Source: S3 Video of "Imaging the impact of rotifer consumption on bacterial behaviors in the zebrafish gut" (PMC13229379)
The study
The authors feed live rotifers, UV-treated to lower their microbial content, to zebrafish larvae and use light sheet fluorescence microscopy to test how feeding affects bacteria in the gut.

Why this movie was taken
It belongs to the first part, on following eaten rotifers in the gut, before bacterial strains are studied. Larvae were derived germ-free, given rotifers at 5 days post-fertilization and imaged the next day, anaesthetised in agarose. Neither larva nor rotifers carry fluorescent proteins: all signal is autofluorescence. Cyan is the green channel (488 nm excitation), magenta the red channel (561 nm). The larva's yolk is also strongly autofluorescent. Rotifers are roughly 100–300 µm long. Each frame is a single-panel maximum intensity projection of a 3D stack, stitched from neighbouring sub-regions along the gut. Frames are 15 min apart; the printed clock runs from 0 to 285 min. Scale bar 200 µm. The frames do not mark which end is anterior. The caption links the movie to Fig 1E, but the text may treat it as a separate example.

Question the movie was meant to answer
Where are the eaten rotifers in the gut over time, and how long do they stay in each part?

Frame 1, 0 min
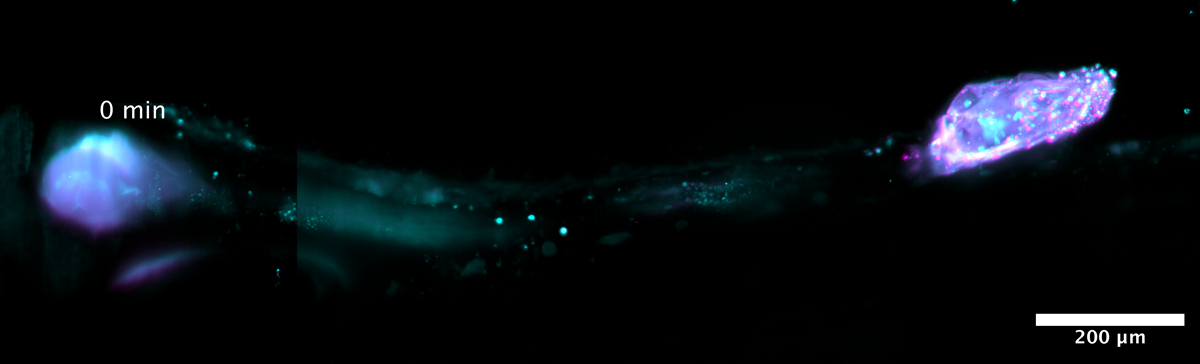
The larval zebrafish gut is a stomachless tube. Swallowed prey enter a wide anterior bulb, where bile and pancreatic enzymes begin digestion, and smooth muscle under enteric neuron control mixes the contents and moves them through the midgut toward the vent. This larva was derived germ-free and fed UV-treated rotifers the day before. Because the signal is all autofluorescence, it can show where prey material lies, but not whether a rotifer is alive or how far it has been digested. The experiment asks how long each part of the gut holds that material.

At the start, strong signal sits at two sites about 1 mm apart. At one end, a smooth, rounded mass about 150 µm across fills the bulb and is probably softened rotifer material. The lens-shaped glow beside it is probably the swim bladder wall lit by the bright contents, since the study's single-larva z-stacks show the same arc around the dark swim bladder; that would make this the anterior end and put the dorsal side on the swim bladder's side. At the other end, a compact, angular body about 250 µm long is bright in both channels and studded with granules. It begins where the gut meets the ventral body wall and slants ventrally, as the last gut segment does on its way to the vent in the study's other fed larva. It is therefore probably earlier prey at or near the vent, and its tip may protrude. Its size fits one rotifer, but packed remains of several are possible. The gut between shows only faint tissue signal and scattered puncta, so no comparable bolus is in transit there.

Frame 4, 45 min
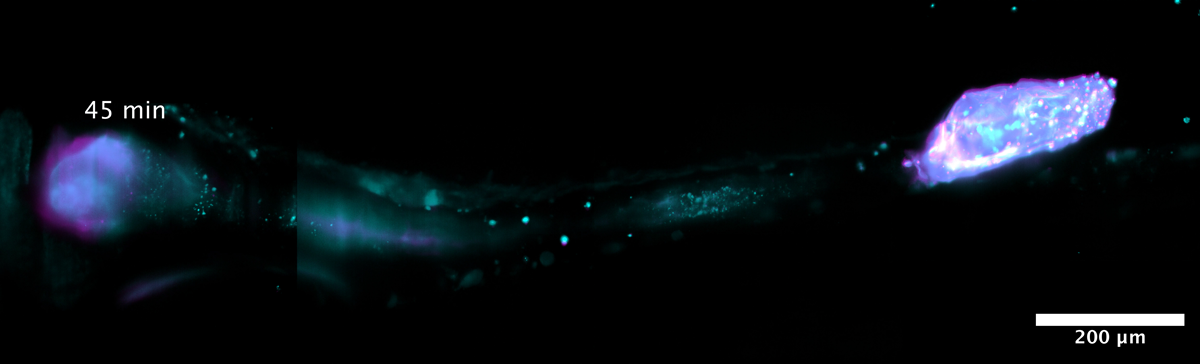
The gut is handling its contents differently at its two ends: the bulb keeps shifting its load, while the distal body stays put. The bulb mass changes outline and internal texture from one time point to the next, consistent with muscular mixing of soft material. If the two channels were recorded in sequence, its coloured fringes probably reflect movement between them rather than chemistry. By 15 min, a diffuse streak bright in both channels appears just downstream, reaches farther along the lumen by 30 min, then is shorter and fainter at 45 min. Softened prey or fluid has probably leaked from the bulb and is being pushed back and forth, since no discrete bolus advances.

The distal body keeps its position, its angular outline and the arrangement of its inner patch and larger granules, so it is being neither propelled nor churned, and shows no sign of a rotifer swimming. Its interior looks more evenly filled, perhaps from spreading contents, but autofluorescence alone cannot establish digestion.

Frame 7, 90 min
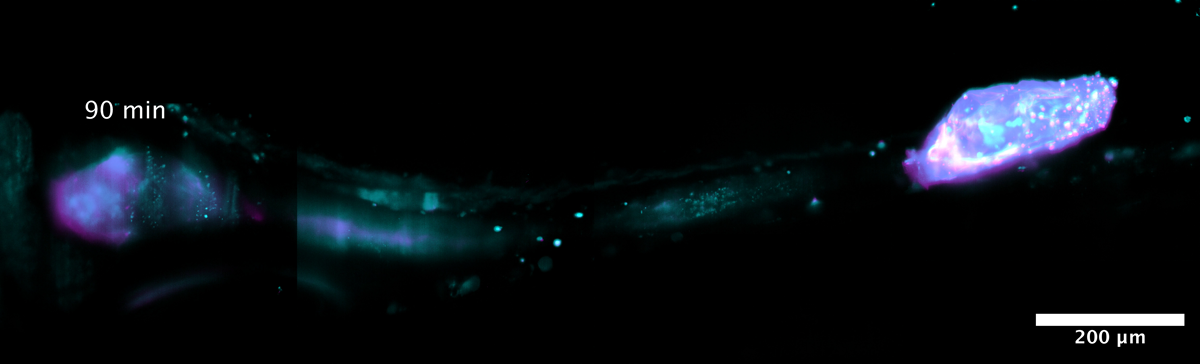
The bulb is still squeezing and refilling, and it begins to shift its load downstream, although most still sits in its anterior part at 90 min. Just downstream of the mass, the gut narrows to a taper at 60 min, with its puncta drawn into a tight band, then is broad again at 75 min. By 90 min a second pocket of prey signal fills it, separated from the main mass by a darker band of puncta. Red-channel signal in the main mass has fallen by about a quarter since 60 min while the pocket's has risen about fourfold, so this is transfer rather than simple fading. The puncta are probably granules in the gut wall, because similar puncta line the folded bulb epithelium in the study's unfed larva; their shifting rows would then report contraction and relaxation. Zebrafish gut waves pass about twice a minute (PMC11708011), so these are isolated snapshots and cannot give a rate. By 90 min the mass has a more angular outline and a lumpy core, probably soft content being kneaded.

The streak in the anterior midgut broadens, then is narrow and bright again at 90 min without advancing, favouring local mixing over transit. The distal body remains unchanged, even in its granule pattern. Its tilt away from the gut's main line fits the ventral bend of the terminal gut toward the vent.

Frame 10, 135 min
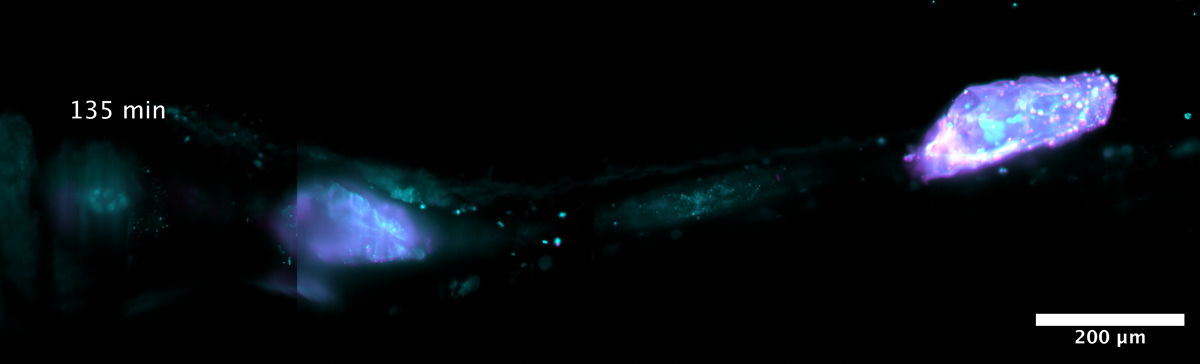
The bulb finishes emptying: prey that began collecting in its downstream part by 90 min is passed on, and by 135 min nearly all of it is in the anterior midgut. At 105 min little changes. By 120 min the main mass has shrunk, the downstream pocket has more than doubled its signal, and a patch mainly in the red channel extends from it toward the midgut, so outflow is already under way. At 135 min the bulb retains only faint signal and some puncta, while a bolus about 200 µm long fills the lumen roughly 350 µm beyond the original mass. Total red-channel signal upstream does not fall, so the bolus can account for what the bulb lost. Probably a propulsive contraction completed the exit, though the wave itself fell between time points.

The glow on the swim bladder side moves with the load, fading beside the bulb and appearing beside the bolus, which supports reflected light from gut contents. The direction of travel supports this end being anterior. The bolus shows sharp, fold-like lines, perhaps crumpled rotifer body wall that resists digestion, so it is not wholly softened material. The distal body does not respond, so this push either fades before reaching it or cannot move it.

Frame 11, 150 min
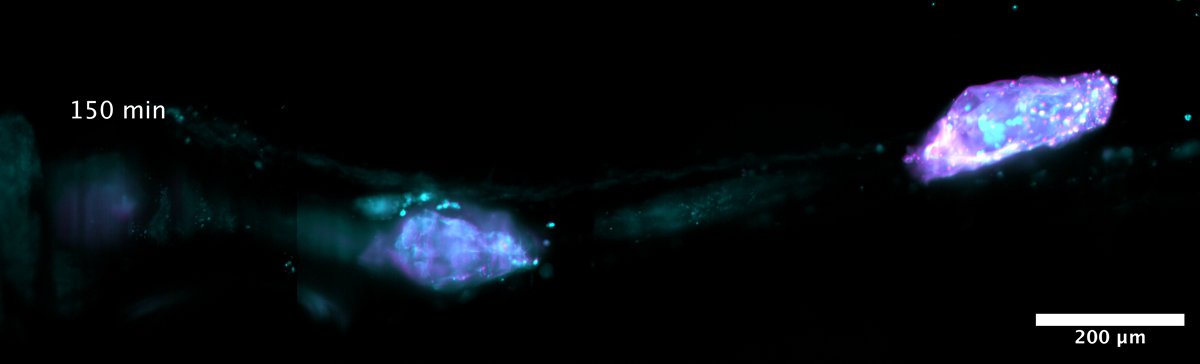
The midgut is carrying the expelled bolus onward as one piece: it moves about another 140 µm toward the vent in 15 min, less than half the previous step. Two successive moves in the same direction, with no return to the bulb, now favour propulsion over back-and-forth mixing, though its path between time points is unseen.

The bolus arrives reoriented and better resolved, as an angular, roughly 200 µm body of creased sheets with a fainter tapered tail. That strengthens the case for a collapsed rotifer body wall, perhaps from one animal, since digestion and kneading have not broken it apart. The gut accommodates it closely: bright granules now line its flank, probably in a wall stretched and shifted by its passage, though loose luminal debris could look similar.

The bulb keeps only a diffuse haze, probably residual fluid. The distal body remains fixed, with nearly 500 µm of gut still separating it from the bolus.

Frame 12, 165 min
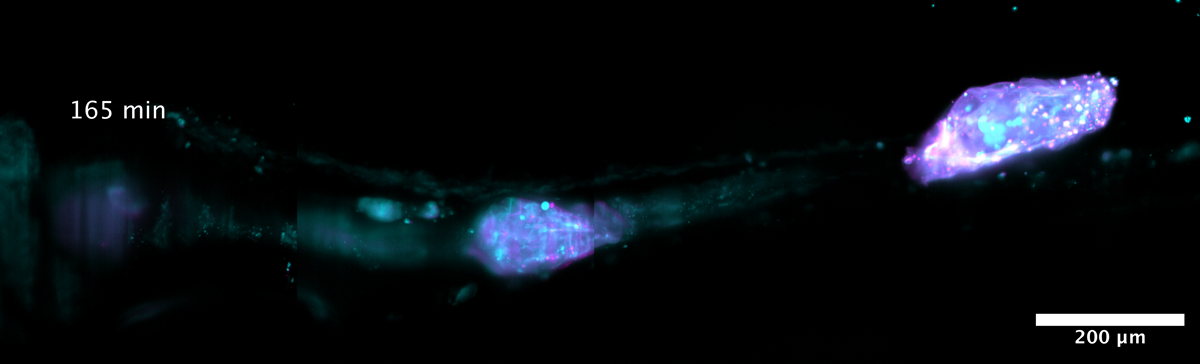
The midgut keeps moving the bolus toward the vent, by about 120 µm, close to the previous step. Three advances in a row without return now make net propulsion the best reading, although back-and-forth movement could still occur between time points. The bolus keeps its roughly 200 µm length and leads with its narrower end. That end shows fine cross-lines meeting a lengthwise line, probably pleats in collapsed rotifer body wall, though preserved muscle bands are possible; the tip crosses a stitching seam, so its exact shape is uncertain.

Matching granules and lines are offset by about 10 µm between channels, while the distal body shows no such shift. If the channels were recorded in sequence, the gut was moving its contents during acquisition.

The bright granules on the flank did not travel with the bolus in the same row, weakly favouring a wall location over attached debris. Faint signal fills the gut behind, perhaps trailing fluid. The distal body still does not move, now about 370 µm ahead.

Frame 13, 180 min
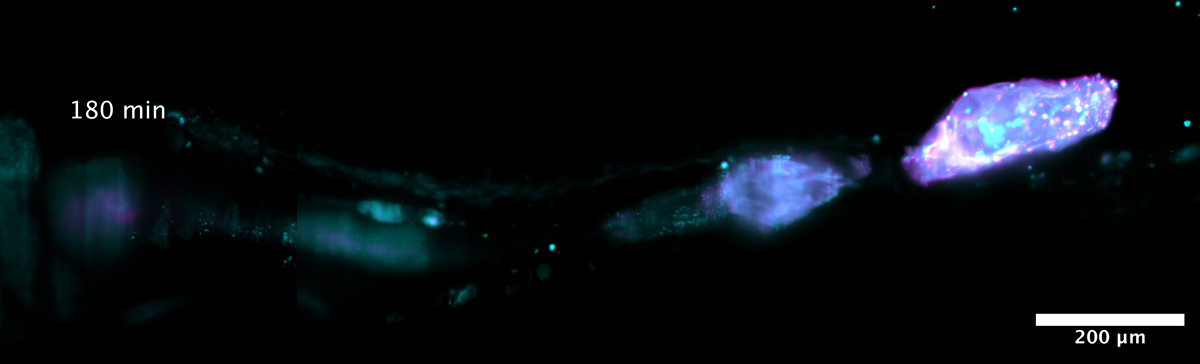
The midgut propels the bolus much farther this time, about 320 µm in 15 min against roughly 120 µm before, leaving its narrow leading tip only about 45 µm from the distal body. The steps have therefore not steadily slowed; uneven pushes or intermittent waves would explain this, but the path between time points is unseen.

The bolus still spans about 200 µm including its tip, so it travels as one piece. Its fine cross-lines are no longer clear, which could mean folding or rotation, but motion or depth blur could also hide them. Just behind it lies a tapered stretch of gut carrying the same granular signal seen there before the bolus passed. The granules are therefore probably in the wall, now narrowed around the lumen, although some trailing debris is possible. Farther back, the lumen where it sat is now nearly dark, so little bright residue remains.

The bolus now tilts toward the distal body, as expected if both follow the terminal gut as it bends ventrally toward the vent. The distal body itself has not moved.

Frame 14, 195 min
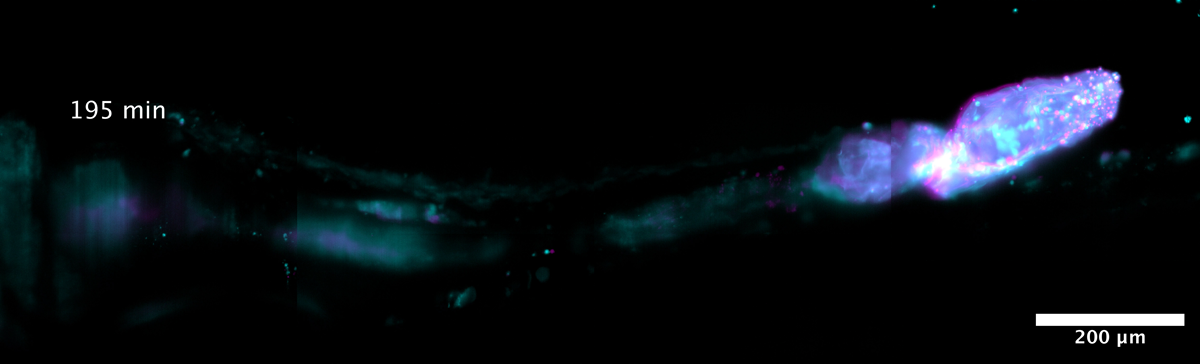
The gut pushes the travelling bolus up against the distal body near the vent, and the distal body shifts for the first time in the series. The bolus's trailing end advances about 140 µm, closing the gap, and its leading end now abuts or overlaps the distal body. The middle of the distal body moves about 15 µm toward the vent but its far tip only about 5 µm, and its near end is displaced dorsally, so its long axis is steeper. The gut is probably pressing and pivoting it, with slight compression, rather than expelling it. Its near end is offset by about 10 µm between channels while tissue beside it is not, which suggests it was moving during acquisition, if the channels were recorded in sequence.

This response to contact is the best evidence so far that the distal body lies in the lumen, although a push through the gut wall could also move it. A bright granule on the ventral body wall shifts about 20 µm, mostly outward, as the bolus arrives, consistent with tissue stretching around it.

The bolus still shows curved folds, so it has not dissolved; a seam across it prevents a firm length. Upstream, the diffuse anterior midgut streak has brightened in the red channel, perhaps with leftover fluid.

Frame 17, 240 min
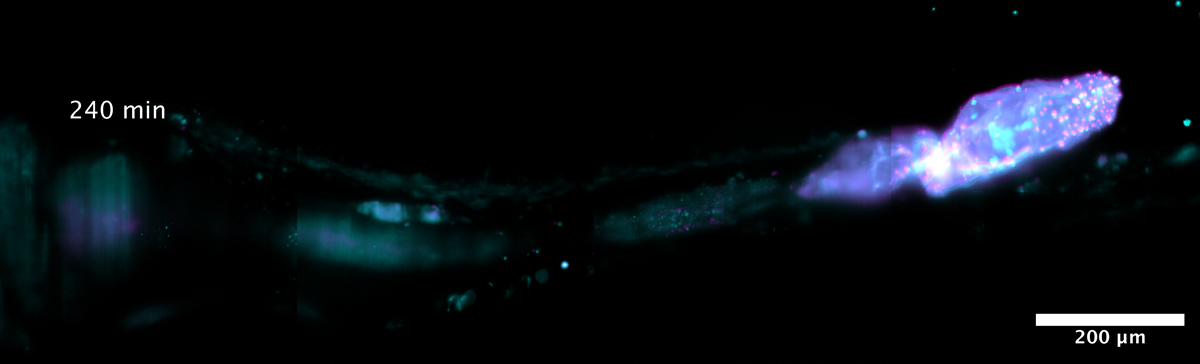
The terminal gut is now holding both boluses: transit stops after contact, and for 45 min neither body advances. The distal body stays about 12 µm closer to the vent than before it was pushed and does not spring back. At 210 min both it and neighbouring tissue are offset between channels in the same direction, so that offset mostly reports movement of the larva. Passage is probably resisted at the vent, either by a closed or contracted outlet or by the agarose around it. In the study's other fed larva, rotifer material likewise stopped with its leading part through the vent and stayed for about 105 min. In other larvae, agarose over the anus blocked bolus exit while strong contractions repeated (PMC8821699). Propulsion weakened by the anaesthetic could also contribute.

The travelling bolus changes shape: its rounded trailing end becomes a point reaching about 20 µm back, probably moulded by the wall closing behind it, or rotated. The body-wall granule beside it eases inward by about 7 µm after allowing for movement of the larva, recovering part of its earlier shift, as expected if stretched tissue relaxes around the narrower end.

Faint red-channel patches change place in and near the bulb, probably residual fluid being mixed. No new bolus forms, so the bulb remains essentially empty.

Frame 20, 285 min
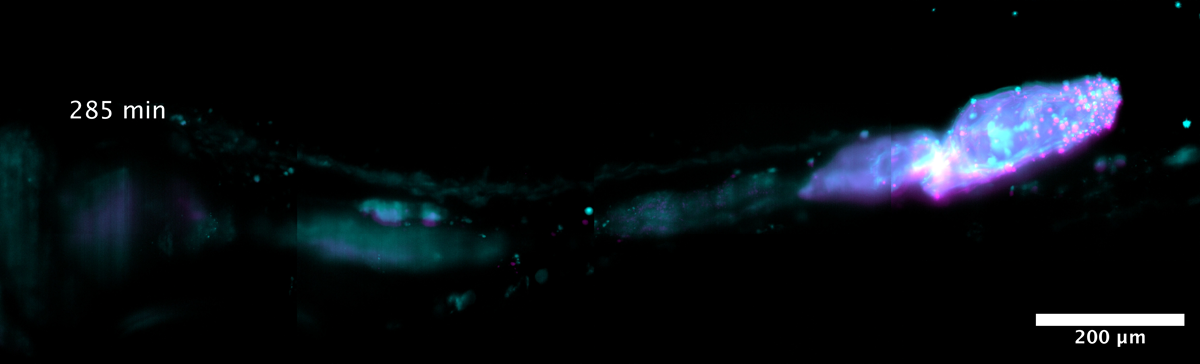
The terminal gut still holds both boluses, and neither advances or disperses by the last time point. The distal body keeps its granules and its green-rich inner patch in place, and the travelling bolus keeps its tapered trailing end, so there is no sign that it is being kneaded apart. Upstream the gut remains active: bulb haze fades to 270 min and partly returns at 285 min, a puncta-lined taper reappears beside it, and the anterior midgut streak changes shape, probably residual fluid being mixed by contracting walls. The channel offset at 285 min is shared by the boluses and nearby tissue outside the gut, so it reports movement of the whole larva rather than of its gut.

Overall, the bulb held prey for at least 120 min while unloading it in stages over the last half hour or more, midgut transit of the main bolus took at most 75 min, and the terminal gut then held it at least 90 min. The distal body stayed for all 285 min without visible expulsion, although its tip may already protrude through the vent, whose edge is not visible here. Thus prey residence here is mostly waiting at the two ends, punctuated by brief transit, in one anaesthetised larva.

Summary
The larval gut stores, mixes and propels food using muscular walls, and in this larva it mostly stored. Autofluorescence shows prey material but not its viability or degree of digestion. From 0 to 75 min, the anterior bulb reshaped a soft-looking mass, consistent with kneading, while its signal slowly fell. By 90 min it had begun filling a second, downstream pocket, by 120 min less than half of the starting red-channel signal remained in the main mass, and by 135 min it was nearly empty. The midgut then carried a creased bolus about 200 µm long, probably a collapsed rotifer, toward the vent in uneven steps: about 140 µm by 150 min, 120 µm by 165 min and 320 µm by 180 min. At 195 min the bolus met a second body, probably earlier prey at or near the vent, which had stayed still until then. It moved about 15 µm toward the vent and did not go back. Transit stopped, and both bodies remained to 285 min without dispersing. The upstream gut kept changing shape, so the stall was not a loss of all motility, although anaesthesia may have weakened propulsion and the agarose mount may have blocked the vent.

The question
The movie answers this partly. Prey material occupied the bulb for at least 120 min (0 to 120 min frames), leaving in stages from about 90 min. The main bolus then spent roughly 45–75 min moving through the midgut (135 to 180 min frames, with arrival by 195 min). It stayed in the terminal gut for at least 90 min (195 to 285 min), while the earlier distal body stayed there for at least 285 min. Bulb and terminal times are minimums because feeding came before imaging and no expulsion was seen. The direction of travel, the swim bladder beside the bulb, and the same layout in the study's other fed larva all fix which end is anterior. The vent's edge is not visible, so part of the distal body may already be outside. Rotifer identity rests on size and folds, and 15 min gaps hide any reversals. One anaesthetised larva cannot give typical times.

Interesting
1. The bulb released its load after long retention, first into a downstream pocket and then as one bolus. A threshold of softening or wall stretch, or a rare strong contraction, might trigger the final exit. The staged release is clear, but the cause is a guess. Faster imaging with enteric neuron or muscle calcium reporters, with and without anaesthetic, could test it.

2. The bolus kept sheet-like folds after leaving the bulb. Rotifer body wall may resist digestion and carry contents, perhaps including microbes, far down the gut. I am moderately confident that a wall persists, but have no evidence about cargo. Rotifers with labelled body wall and contents, plus histology of the bolus, could test this.

3. The distal body shifted only when the bolus arrived, and neither then advanced. In the study's other fed larva, rotifer material also halted at the vent for about 105 min, so the outlet seems to be where transit stops. A closed vent, weak propulsion or agarose could each cause this; agarose over the anus is known to block bolus exit while strong contractions repeat (PMC8821699). The contact and stall are clear, the mechanism is not. Repeating the imaging with agarose cleared from the vent, and with a muscle reporter, could separate these.

